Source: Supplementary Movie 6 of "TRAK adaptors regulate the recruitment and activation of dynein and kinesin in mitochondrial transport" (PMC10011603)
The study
The authors rebuild microtubule-based transport in vitro from purified proteins, without cells. They image single molecules by TIRF microscopy to ask how motors, adaptors and the mitochondrial docking protein syntaphilin (SNPH) work together.

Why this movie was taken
It is part of testing models of how SNPH, which is thought to anchor mitochondria to microtubules, might affect motors. Full-length human kinesin-1 (KIF5B) carries the dye LD655 (cyan). Human SNPH lacking its transmembrane domain carries GFP (red). Microtubules are fixed to the glass; no separate microtubule colour is listed. Top panel: 0 nM SNPH. Bottom panel: 500 nM SNPH. Both contain 10 nM MAP7, a microtubule-associated protein that kinesin-1 needs for activity. The printed clock runs from 0.0 to 44.7 s over 150 frames, about 0.3 s per frame (the legend gives 250 ms per frame). Scale bar 5 µm.

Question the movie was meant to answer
Where is SNPH found, and how do kinesin binding to microtubules and kinesin movement compare with and without SNPH?

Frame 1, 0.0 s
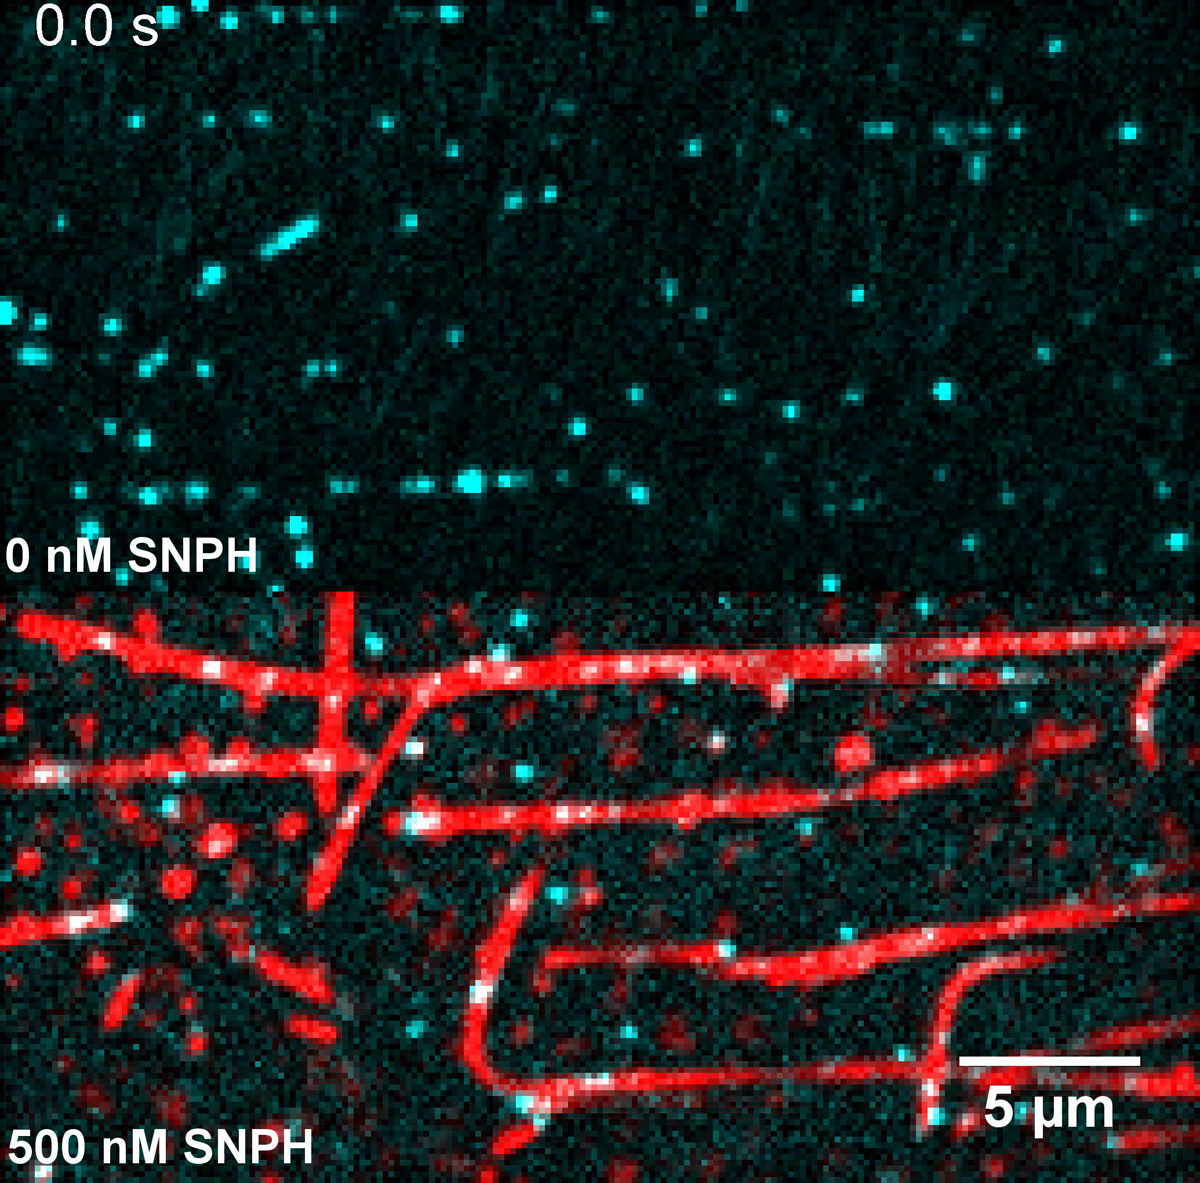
Kinesin-1 is a two-headed motor that hydrolyses ATP to step toward microtubule plus ends, and in cells it carries mitochondria outward along axons. Full-length kinesin-1 tends to fold into an autoinhibited state that binds microtubules poorly; from other work, MAP7 helps by recruiting it to the lattice. SNPH is thought to hold axonal mitochondria in place, either by tethering them to microtubules or by impeding the motor. With its membrane anchor removed and no mitochondria present, this assay asks whether SNPH on its own blocks kinesin landing or stepping.

At the start, SNPH has already bound extensively along the microtubules, so its GFP traces nearly continuous filaments. SNPH also forms scattered spots between them, probably protein stuck to the glass or small clusters. Without SNPH, kinesins appear as separate puncta, several lined up in rows that reveal otherwise unseen microtubules. With SNPH, kinesin still overlaps many coated filaments, so the coat does not exclude it completely. Kinesin is concentrated at a few filament ends, which could be plus ends where motors collect, though polarity is unmarked. A single frame cannot separate walking motors from stalled ones, and differing microtubule layouts and background make binding hard to compare by eye.

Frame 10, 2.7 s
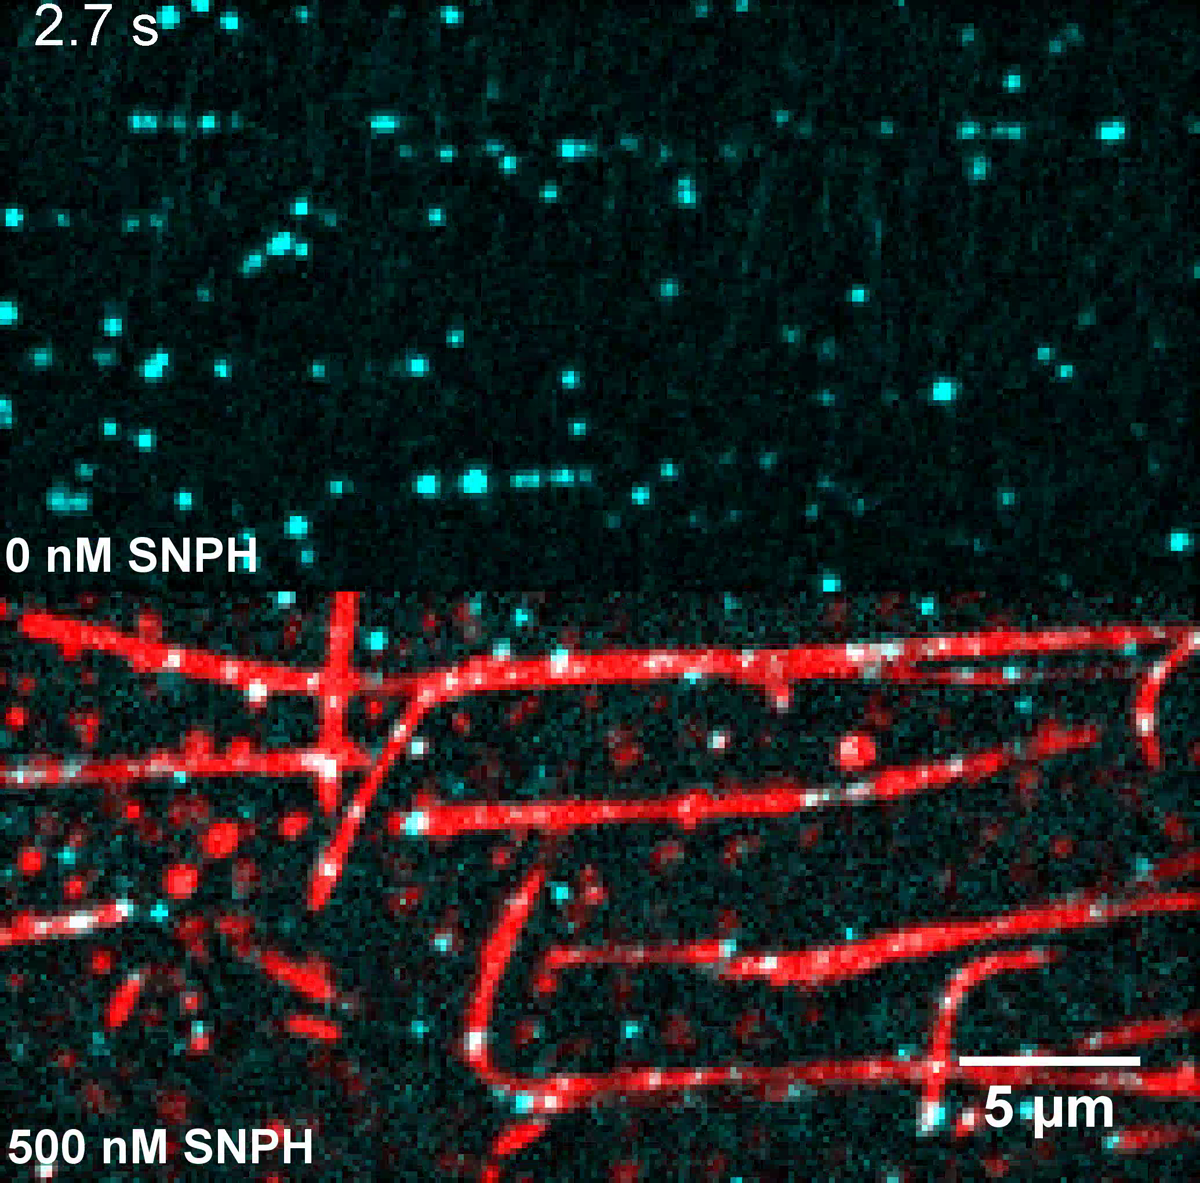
Without SNPH, kinesin-1 is landing, stepping and leaving within seconds, so the bare microtubules are working tracks. On the oblique row, one motor advances about 1.8 µm in 1.8 s, roughly the 1 µm/s of ATP-driven kinesin-1 stepping, then merges with a bright spot that barely moves. That spot is probably a stalled motor or small cluster, or a motor stuck near a track end. Other rows also rearrange, while several isolated puncta stay put and are probably motors stuck to glass.

With SNPH, the coat does not visibly change, yet kinesin overlapping it is redistributed. On the bent filament a spot shifts about 1.4 µm, suggesting movement near 0.5 µm/s, although crowding makes its identity uncertain. Kinesin persists at the end of the middle filament, as expected for either plus-end accumulation or immobile protein. SNPH therefore does not simply freeze every motor, but this short interval cannot show whether it reduces landing or speed.

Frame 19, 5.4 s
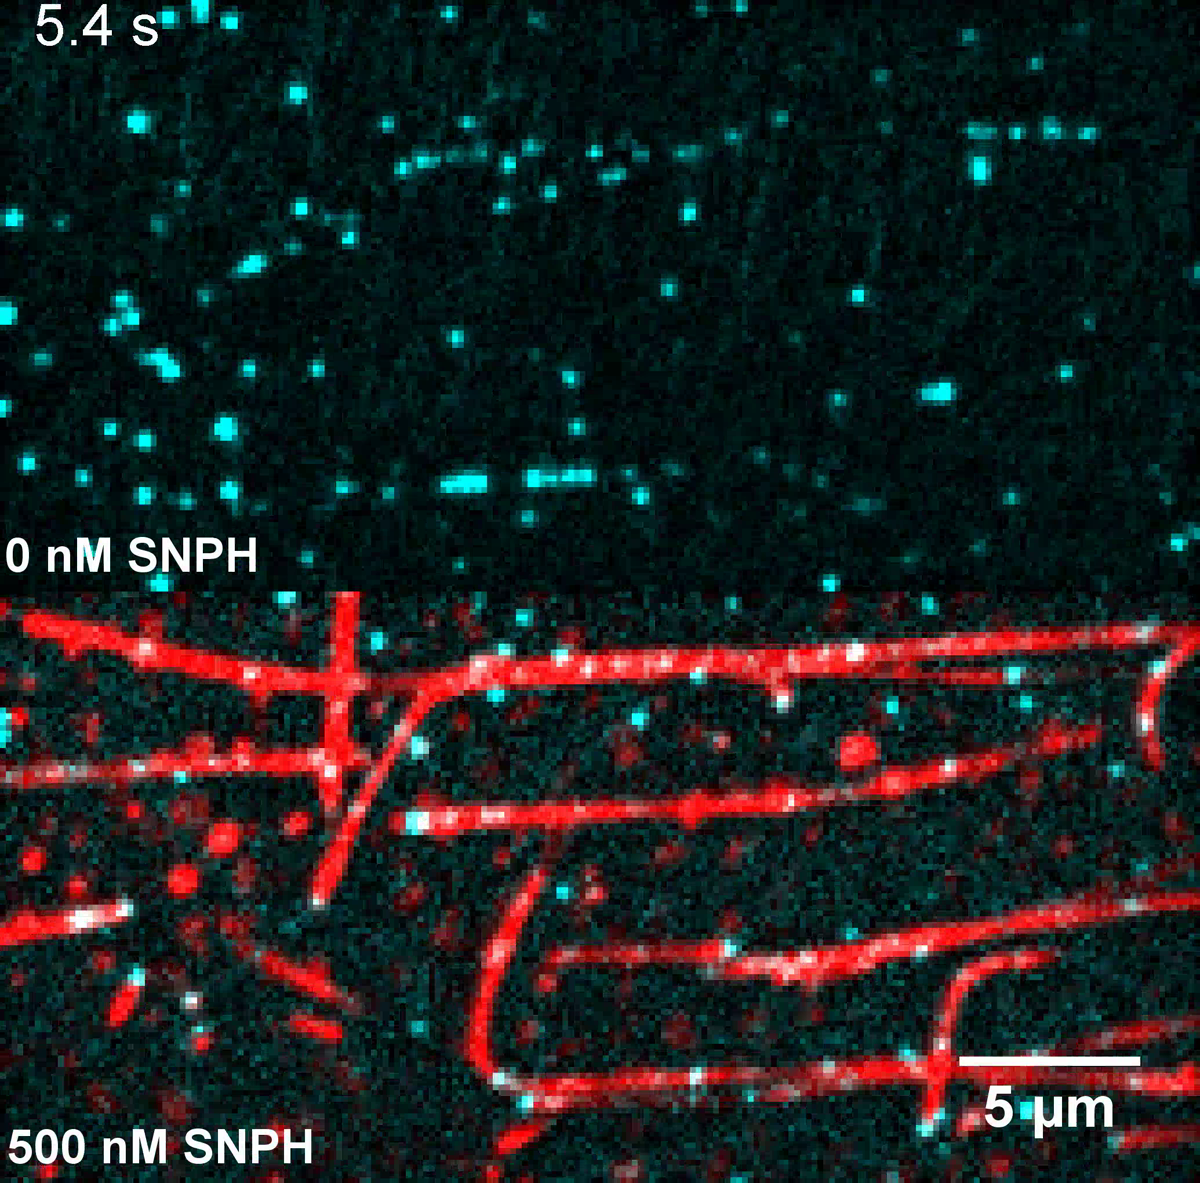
Without SNPH, kinesin-1 keeps stepping along the bare tracks and collects at preferred sites. On the short upper-left row, motors converge on one end over about 2 µm and leave a single bright spot, probably a plus end where motors pause before detaching. I called the bright spot on the oblique row barely mobile, but its signal shifts about 1 µm by 4.2 s, then nearly stops, so it probably includes motors that walk and pause. An isolated spot also disappears, by detachment or bleaching, while many neighbours remain fixed.

With SNPH, the coat stays in place and kinesin continues to redistribute on it. On the bent filament, kinesin shifts roughly 1 µm and is at the lower end by 4.2 s, where it stays. On the L-shaped filament, a bright motor that has been walking since the first frame goes around the bend, covering about 1.5 µm between 2.7 and 5.4 s, close to 0.55 µm/s. It was as fast before the bend, so neither the curve nor the coat stops it. Kinesin therefore walks on SNPH-decorated microtubules, although these few paths cannot establish equal landing or speed.

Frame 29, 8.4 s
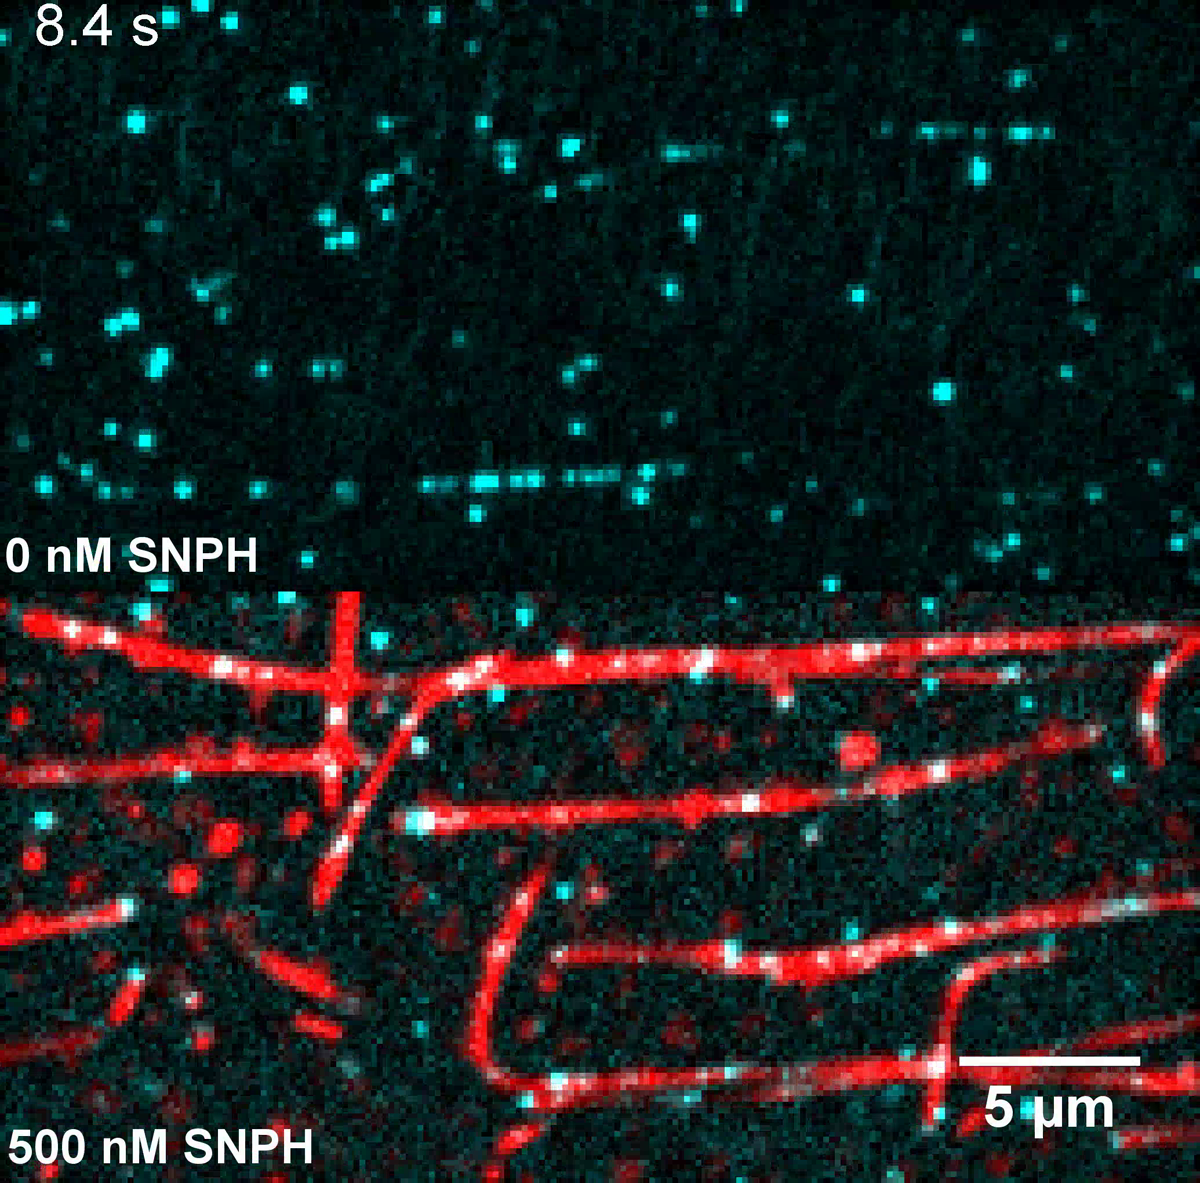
Without SNPH, kinesin-1 breaks up a local traffic jam by leaving it in both directions. The bright spot on the oblique row elongates, then splits into separate puncta, so it was a cluster of motors, not one stalled molecule. One punctum heads up onto the sloping row beside the upper row, covering about 1.9 µm from 5.7 to 8.4 s at 0.7 µm/s, while another drifts about 1 µm toward the oblique row's lower end. Motors from the upper row meanwhile follow its curve down into the oblique row, one at about 0.8 µm/s. The upper and oblique rows are therefore probably one bent microtubule, overlapped at its lower part by a second of opposite polarity. The far-right train shifts together more slowly, near 0.4 µm/s.

With SNPH, kinesin still moves along the coat. On the middle filament a motor travels about 1 µm toward the kinesin-rich end, then pauses, which supports that end being the plus end. The spot I said stays at the bent filament's lower end has now gone, by detachment or bleaching. A faint SNPH-coated segment also appears at lower left, probably a loosely attached microtubule swinging into the TIRF field. Relative landing rates remain unresolved.

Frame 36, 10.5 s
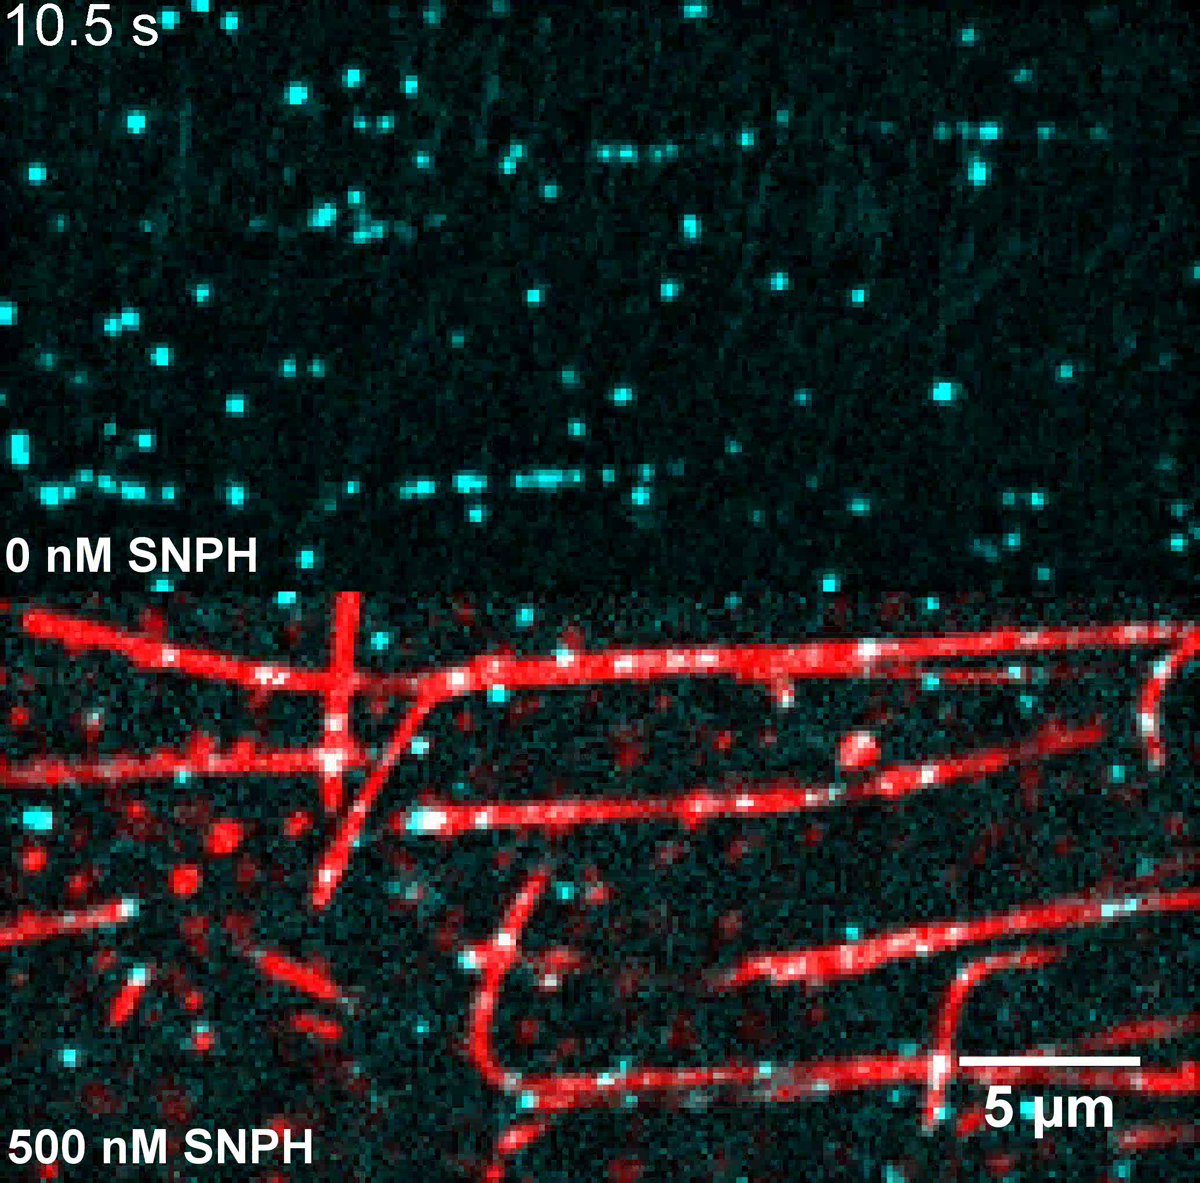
Brownian bending moves part of an SNPH-decorated microtubule in and out of the TIRF field. Several micrometres of the filament below the middle one vanish by 8.7 s, reappear across the L-shaped filament by 9.0 s and are gone again at 10.5 s. Microtubule growth or loss is far too slow for this, so SNPH has probably not unbound; the filament end is poorly fixed to the glass. The faint lower-left segment has also gone, supporting that reading. Such fading would hide bound kinesin too, so it should not be counted as detachment.

On steadier SNPH-coated tracks, kinesin-1 still moves. A spot on the upper-left filament advances about 1.3 µm, near 0.6 µm/s, and one on the bent filament shifts toward its lower end and slows there.

Without SNPH, motors keep rearranging along the rows. New isolated puncta appear by 9.6 s and stay put, probably glass-bound, so not every arrival is a microtubule landing.

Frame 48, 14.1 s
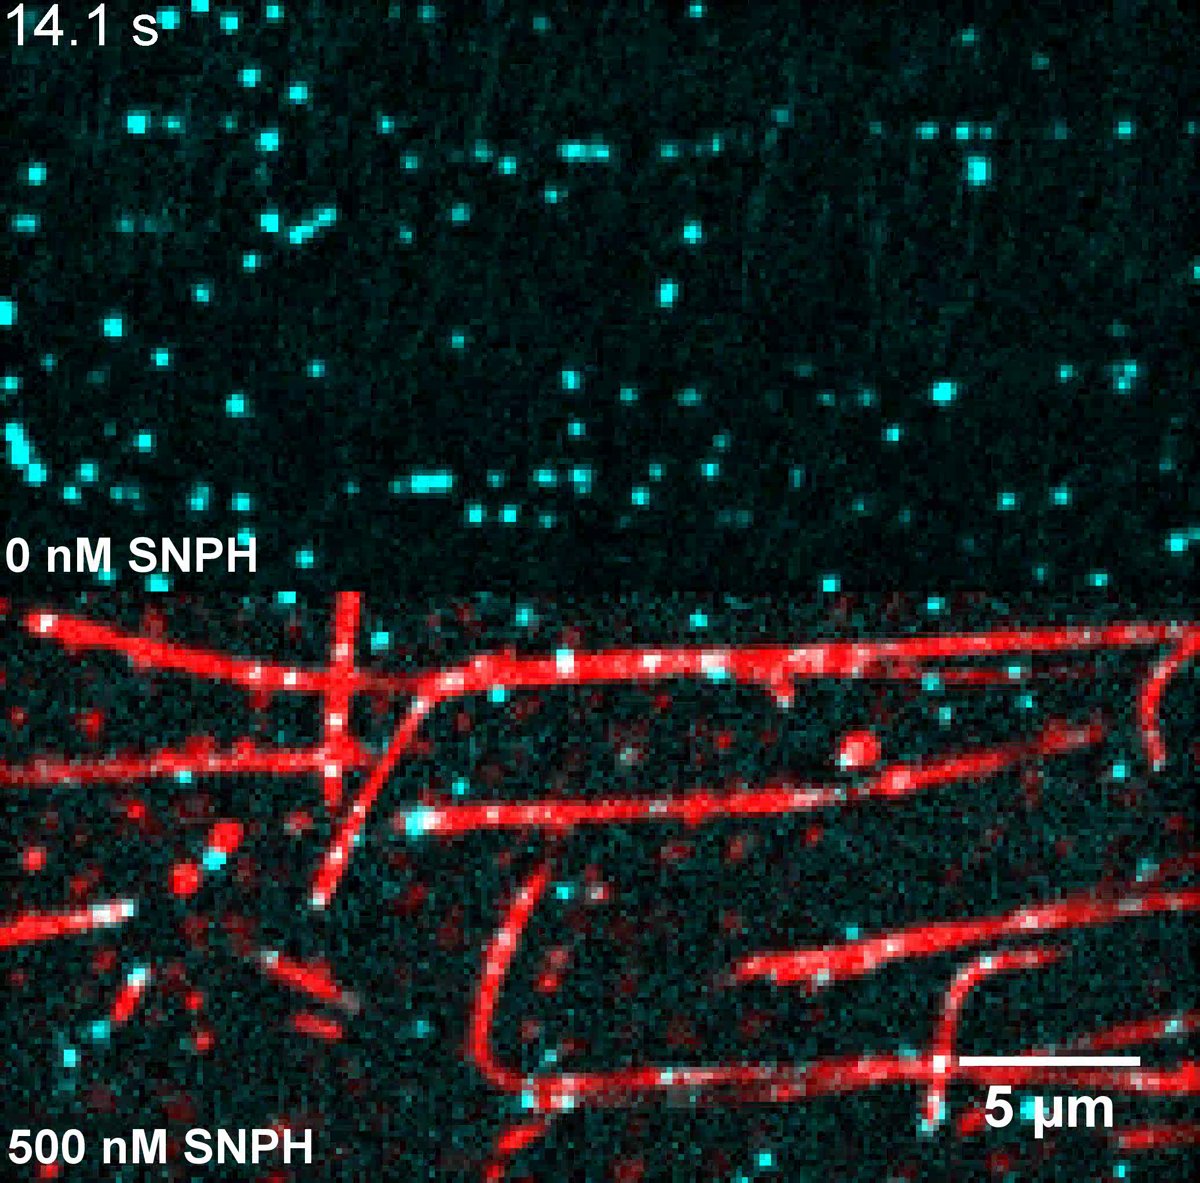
Without SNPH, kinesin-1 keeps cycling between short runs, pauses and crowding. On the oblique row, a cluster spreads into separate motors and then regroups, advancing about 1.1 µm from 12.3 to 14.1 s, near 0.6 µm/s. On the lower middle row, one motor stays put for over a second while another walks into it at about 0.6 µm/s and their signals merge. A stalled motor can therefore hold up others on bare microtubules, with no SNPH required, although the frames do not show whether the two share one track.

With SNPH, the coat stays put while kinesin occupancy on it turns over. The bent filament's lower end, empty at 8.4 s, again holds kinesin, delivered by a motor that slows as it arrives, which supports it being a plus end that motors reach and leave. Kinesin also brightens at the tip of the lower-left filament and appears at the upper-left filament's outer end. That second signal probably landed there, because runs on this filament have gone inward. Kinesin disappears from the curved far-right filament while its SNPH remains visible, so detachment or bleaching is likelier than that segment leaving the TIRF field.

